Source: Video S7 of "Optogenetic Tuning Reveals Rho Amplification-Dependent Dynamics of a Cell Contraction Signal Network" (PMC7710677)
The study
The authors combine live imaging of human U2OS osteosarcoma cells with mathematical modelling to study the signal network of Rho, its activator GEF-H1 and myosin, which controls local cell contraction.

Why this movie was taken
It sets a recording of a living cell beside a computer simulation of reactions plus diffusion. Left: TIRF microscopy (signal near the cell's attached surface) of a U2OS cell co-expressing the Rho activity sensor mCherry-Rhotekin-GBD and EGFP-GEF-H1, the latter at an intermediate level; only the sensor is shown. Right: Rho activity from a cellular automata simulation with intermediate total GEF-H1 (the caption heading says "high"); it is not a cell. Both are in false colour, apparently from black (low) through purple and orange to yellow-white (high). The same white outline is drawn on both panels; the text does not explain it. The clocks differ: left 20 frames/min, 0 to 1:18 min:s; right 9.6 frames/min, 0 to 2:42. 27 frames. Scale bars 10 µm.

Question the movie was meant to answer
How is Rho activity distributed in space and time in the cell and in the simulation, and how do the two compare?

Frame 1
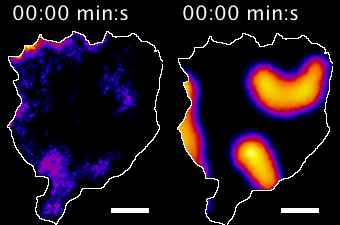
Rho in this U2OS cell is active only in patches, leaving most of the basal cortex quiet. Rho is a membrane-bound switch: GEF-H1 loads it with GTP, and active Rho drives myosin II contraction through its effectors. Earlier work in such cells indicates that active Rho also recruits more GEF-H1, a self-amplifying loop, while myosin, following with a delay, inhibits GEF-H1. Fast activation with slow inhibition can make the cortex excitable, so that activity ignites, spreads and dies away. The Rhotekin-GBD sensor binds Rho-GTP, so its enrichment near the attached membrane reports active Rho, though not contraction itself. The comparison asks whether these reactions plus diffusion, at intermediate GEF-H1, suffice to pattern Rho as the cell does.

At the start, the cell's Rho activity is strongest in a thin band along one stretch of its scalloped margin, with weaker, ragged patches at the base of the tail-like extension, within it and in the opposite half of the cell. The simulation, probably confined to this cell's outline, instead holds a few broad, smooth domains: a bent band, an oval touching the border and a strip along one side. Inactive membrane separates them. A single frame cannot show whether any of these zones is travelling, growing or fading.

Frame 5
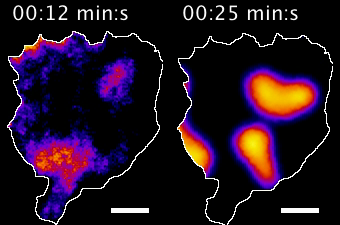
Rho activation is igniting at the base of the tail: within about 12 s the displayed activity there roughly triples and spreads several micrometres to both sides and into the cell body. The rise comes first beside the neck and several seconds later deeper in the body, as for a front entering from the tail side. Such rapid gain fits the proposed loop in which active Rho recruits GEF-H1, with diffusion probably seeding neighbouring cortex, although basal membrane moving closer to the glass could add to the sensor signal. The neck brightens too, while the tail tip and a weak patch lateral to the base show no net change, so no zone has clearly switched off and delayed inhibition is not yet visible. In the opposite half, diffuse activity consolidates into a brighter patch nearer the scalloped margin, while the band along that margin barely changes and so seems sustained.

Over its own 25 s, the simulation mostly reshapes and shifts strong domains, losing nearly a fifth of its strongly active area: the bent band withdraws from the border, the oval's inner end swells, and the side strip contracts into a bulging zone. Both systems are dynamic, but only the cell shows clear local ignition here.

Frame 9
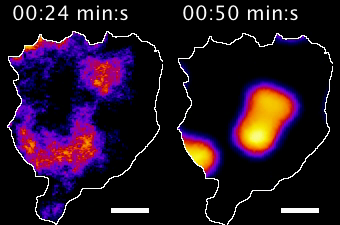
The cell's Rho activity now behaves like a travelling excitable wave. From the tail base, activity moves into the cell body along two arms, one up the adjacent margin and one inward, the inner front covering about 7 µm in 12 s (roughly 0.5 µm/s), while the neck behind them dims to about a quarter of its peak. This fits the proposed loop: GEF-H1-driven amplification would ignite neighbouring quiet cortex, and delayed inhibition would silence cortex already active. Myosin is the expected inhibitor, but its recruitment in such cells peaks about 40 s after Rho (PMC13646499), and the neck dims within about 20 s, so myosin would have to act well before its own maximum, or another inhibitor must help. In the opposite half, the patch intensifies and its centre shifts about 3 µm toward the first wave's inner side, but the two have not merged. The marginal band persists, so it may be held by local conditions the wave lacks.

In the simulation, the two interior domains fuse: weak activity first bridges the gap, then strengthens as their outer ends retreat. Spread of activator from both sides probably pushes the gap past threshold. The side strip rounds up, and faint activity appears at the scalloped border. Model and cell thus share advance with trailing decay, though simulated domains are smoother and stronger.

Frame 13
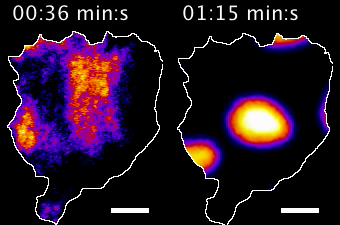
The cell's two Rho activity fronts now meet and fuse. The inner arm and the opposite patch closed their gap of a few micrometres by about 30 s, forming a column roughly 24 µm long, and activity then rose across the former gap. That cortex had been quiet, so it was probably still excitable and pushed over threshold from both sides. Meanwhile Rho switches off in the bridge between the two arms, splitting the original wave. The marginal arm becomes a compact, stronger focus about 4 µm further along the edge. The tail base, still active at 24 s, falls almost silent by 36 s. It shuts off beside the neck first and deeper in the body up to 10 s later, in the order it had ignited, each stretch having been active for roughly 25 s. That sequence is what a travelling pulse with delayed local inhibition should leave behind it, though neither myosin nor any other inhibitor is shown.

The simulated fused domain first rounds up and intensifies, then lengthens across its original axis. Inhibitor left where its ends withdrew probably makes the flanks relatively easier to activate. New border activity strengthens at the scalloped edge and appears on one side, while the older side domain barely moves. Both systems have now fused activity zones, but the cell's remains more elongated and irregular.

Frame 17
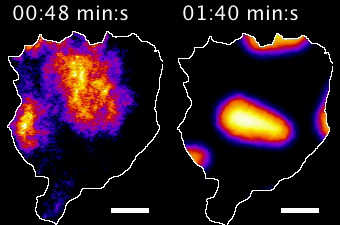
The cell's merged Rho wave is now turning from a column into a broader, shorter domain: Rho switches off at the end facing the tail, which retreats about 4 µm, while activity strengthens along the core. Weaker activity spreads several micrometres into the flanks, toward the marginal focus near the scalloped edge and toward the quiet side at mid-height. These flanks had been quiet or weakly active, so they were probably still excitable, whereas the trailing end had fired and was probably inhibited. The marginal focus persists, its peak creeping about 2 µm further from the tail as its link to the interior fades. The scalloped-margin band holds its strongest stretch almost unchanged and loses activity only at its corner end, so most of it still behaves independently of the wave.

The simulated interior domain keeps lengthening, by advance at one end, while its peak declines, as expected if inhibitor accumulates where Rho has been active longest. The older side domain shrinks, but border activity at the scalloped edge spreads about 7 µm and the opposite side zone grows. Both systems thus relocate activity by uneven gain and loss, though the cell's core is still strengthening.

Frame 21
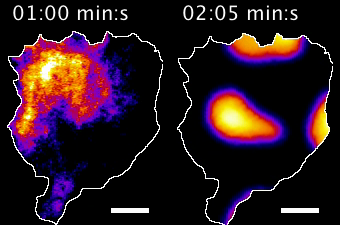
The cell's interior Rho wave now sweeps into the formerly quiet corner between the marginal focus and the scalloped edge, fusing with both into one arch. Weak activity bridges first, alongside the margin, and then intensifies: the front crosses the corner toward the side margin at roughly 0.6 µm/s, about the speed of the first wave's inner arm, while the marginal focus extends up the edge to meet it. The old core keeps the peak through 54 s; by 60 s the newly lit corner is strongest, about 9 µm nearer the side margin, while the opposite flank dims and the tail-facing ends retreat. The weak spread toward the quiet side was therefore transient. Advance into rested cortex with loss behind again suggests local amplification followed by inhibition. Rho also gradually reactivates, weakly, in the tail and its neck, which had earlier gone quiet, so inhibition there has probably relaxed enough to permit another activation.

In the simulation, the older side domain goes out and the interior domain tapers: one end advances a few micrometres while the other dims. Border zones keep growing, and new activity appears along the tail's edge. Both systems thus relocate activity, but only the cell joins its zones here; the simulated ones stay separate.

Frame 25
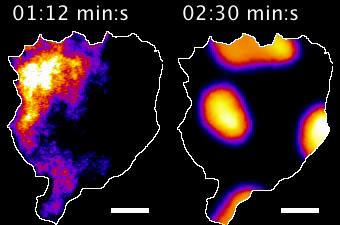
The cell's Rho wave is now running up against the margin. Activity concentrates in the corner beside the scalloped edge, its peak broadening to display saturation and shifting about 3 µm edgeward, while Rho switches off along the trailing inner flank, which withdraws several micrometres. The margin probably helps retain activator, since it cannot diffuse past the edge, though closer membrane contact could also raise the signal. The tail neck, which had fired and gone quiet, is reactivating: weak activity strengthens steadily, enters the cell body and by 72 s meets the marginal arm through a faint bridge. This supports recovery from inhibition, roughly a minute after the first ignition, but the activity remains much weaker than the main wave.

The simulated interior domain loses its tapered end and becomes a compact oval, so its centre moves 3 to 4 µm away from the growing far-side zone, toward the margin where the older side domain went out. Border activity extends about 5 µm along the scalloped edge, intensifies at the far side and spreads across the tail. Both systems now hold strong activity at borders, but the simulated domains remain separate and sharply bounded.

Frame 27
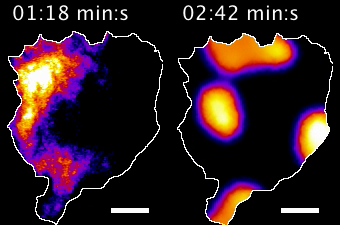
The cell's tail base is firing again: Rho activity rising from the neck brings the base to a moderate level within 6 s and spreads into the cell body, while the tail tip dims. The second activation retraces the path of the first, neck before base before body, and the weak patch lateral to the base has lit again with it. Each stretch reaches half its first peak about 65 to 73 s after it first did so, and this time the front moves more slowly, at roughly 0.5 µm/s against about 1 µm/s. A refractory cortex that recovers only partly would explain both the return and its slower pace, although one recurrence does not establish a rhythm. Meanwhile the main wave stops advancing. Its inner flank withdraws about 3 µm, leaving a compact core and a narrow arm along the margin, probably because inhibition is catching up where no fresh cortex remains ahead.

In the simulation, the scalloped-edge zone bulges toward the interior oval, which shifts 1 to 2 µm toward it and the nearer side margin, and a weak bridge forms, much as in the earlier fusion. The far-side zone also enlarges. Reaction and diffusion thus reproduce ignition, fusion and relocation, but not the cell's ragged fronts, which probably reflect uneven cortex and noise in the recording. The framework is described as built on stochastic equations (PMC11966648), so reaction noise alone may not roughen its domains.

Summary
Active Rho is thought to recruit its activator GEF-H1, while delayed myosin inhibits it, making the cortex excitable. In this cell, Rho activity began in patches and a band along the scalloped margin. By 12 s it intensified at the tail base, rising beside the neck before deeper in the body. By 24 s it advanced along the margin and inward, leaving the neck dim, and the tail base shut off in the same order by 36 s. The inner front met a second patch at about 30 s. The merged domain broadened by 48 s, then joined the marginal focus near the scalloped edge by 60 s as its trailing side switched off. By 78 s the strongest activity was confined beside the margin, and the tail base was active again, 65 to 73 s after first igniting and along the same path. Advance, trailing decay and recovery fit amplification with delayed inhibition, although neither GEF-H1 nor myosin is shown.

On its own clock, the simulation also fused two domains (by 0:50), reshaped them, lost one side domain (by 2:05) and gained border activity through 2:42.

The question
The movie answers partly. The cell's Rho activity forms large, ragged zones that ignite, travel, merge and fade within tens of seconds (24, 48, 60 and 78 s), with one local return. The simulation produces similarly large zones that appear, move, fuse and vanish (0:50, 1:40, 2:05 and 2:42), so reaction plus diffusion can generate broadly comparable dynamics. Its zones are smoother, sharply bounded and more evenly strong, and they do not follow the cell's path. Played frame by frame the speeds look closer than they are, because each simulated frame spans about 2.1-fold more time: on their own clocks, cell fronts cover roughly 0.5 to 1 µm/s, whereas the simulated scalloped-edge zone and interior domain move at about 0.15 µm/s. In the companion low-GEF-H1 recording (Video S6), sensor signal covers most of the cell and fluctuates without such all-or-none zones, but construct, sampling and perhaps display scaling differ. One cell, one run and no perturbation cannot establish the mechanism or a period.

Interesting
The cell's activity partly circles a quieted interior: inward from the tail base, toward the scalloped edge, then beside the margin, before the tail base returns. This might be re-entry. I have low confidence, because the neck was already reactivating from about 50 s, before the faint bridge to the marginal arm appeared, and the second activation ran from the neck into the body. A local pacemaker near the tail fits better. Longer recordings with phase maps, or optogenetic interruption of the marginal arm, would test it.

Tail-base cortex stays active for only about 25 s at each point, yet myosin recruitment in such cells peaks about 40 s after Rho (PMC13646499). Early myosin could suffice, or a faster inhibitor may help; confidence is moderate for the timing and low for the cause. Imaging myosin with the sensor here, with and without a myosin inhibitor, would test it.

Cortex along the side opposite the marginal focus stays almost silent throughout. The silence is clear, its cause uncertain: fewer activators, GEF-H1 held on microtubules, or poor contact with the glass. A membrane marker, the GEF-H1 channel, local optogenetic Rho activation and nocodazole could separate these.

The strongest stretch of the scalloped-margin band loses only about 15% of its displayed signal over the whole movie while waves pass elsewhere; only its corner end dims by half before partly recovering. Adhesions or membrane geometry might sustain Rho there; confidence is moderate for the persistence and low for the cause. Imaging paxillin, myosin and a membrane marker together with the Rho sensor would test it.

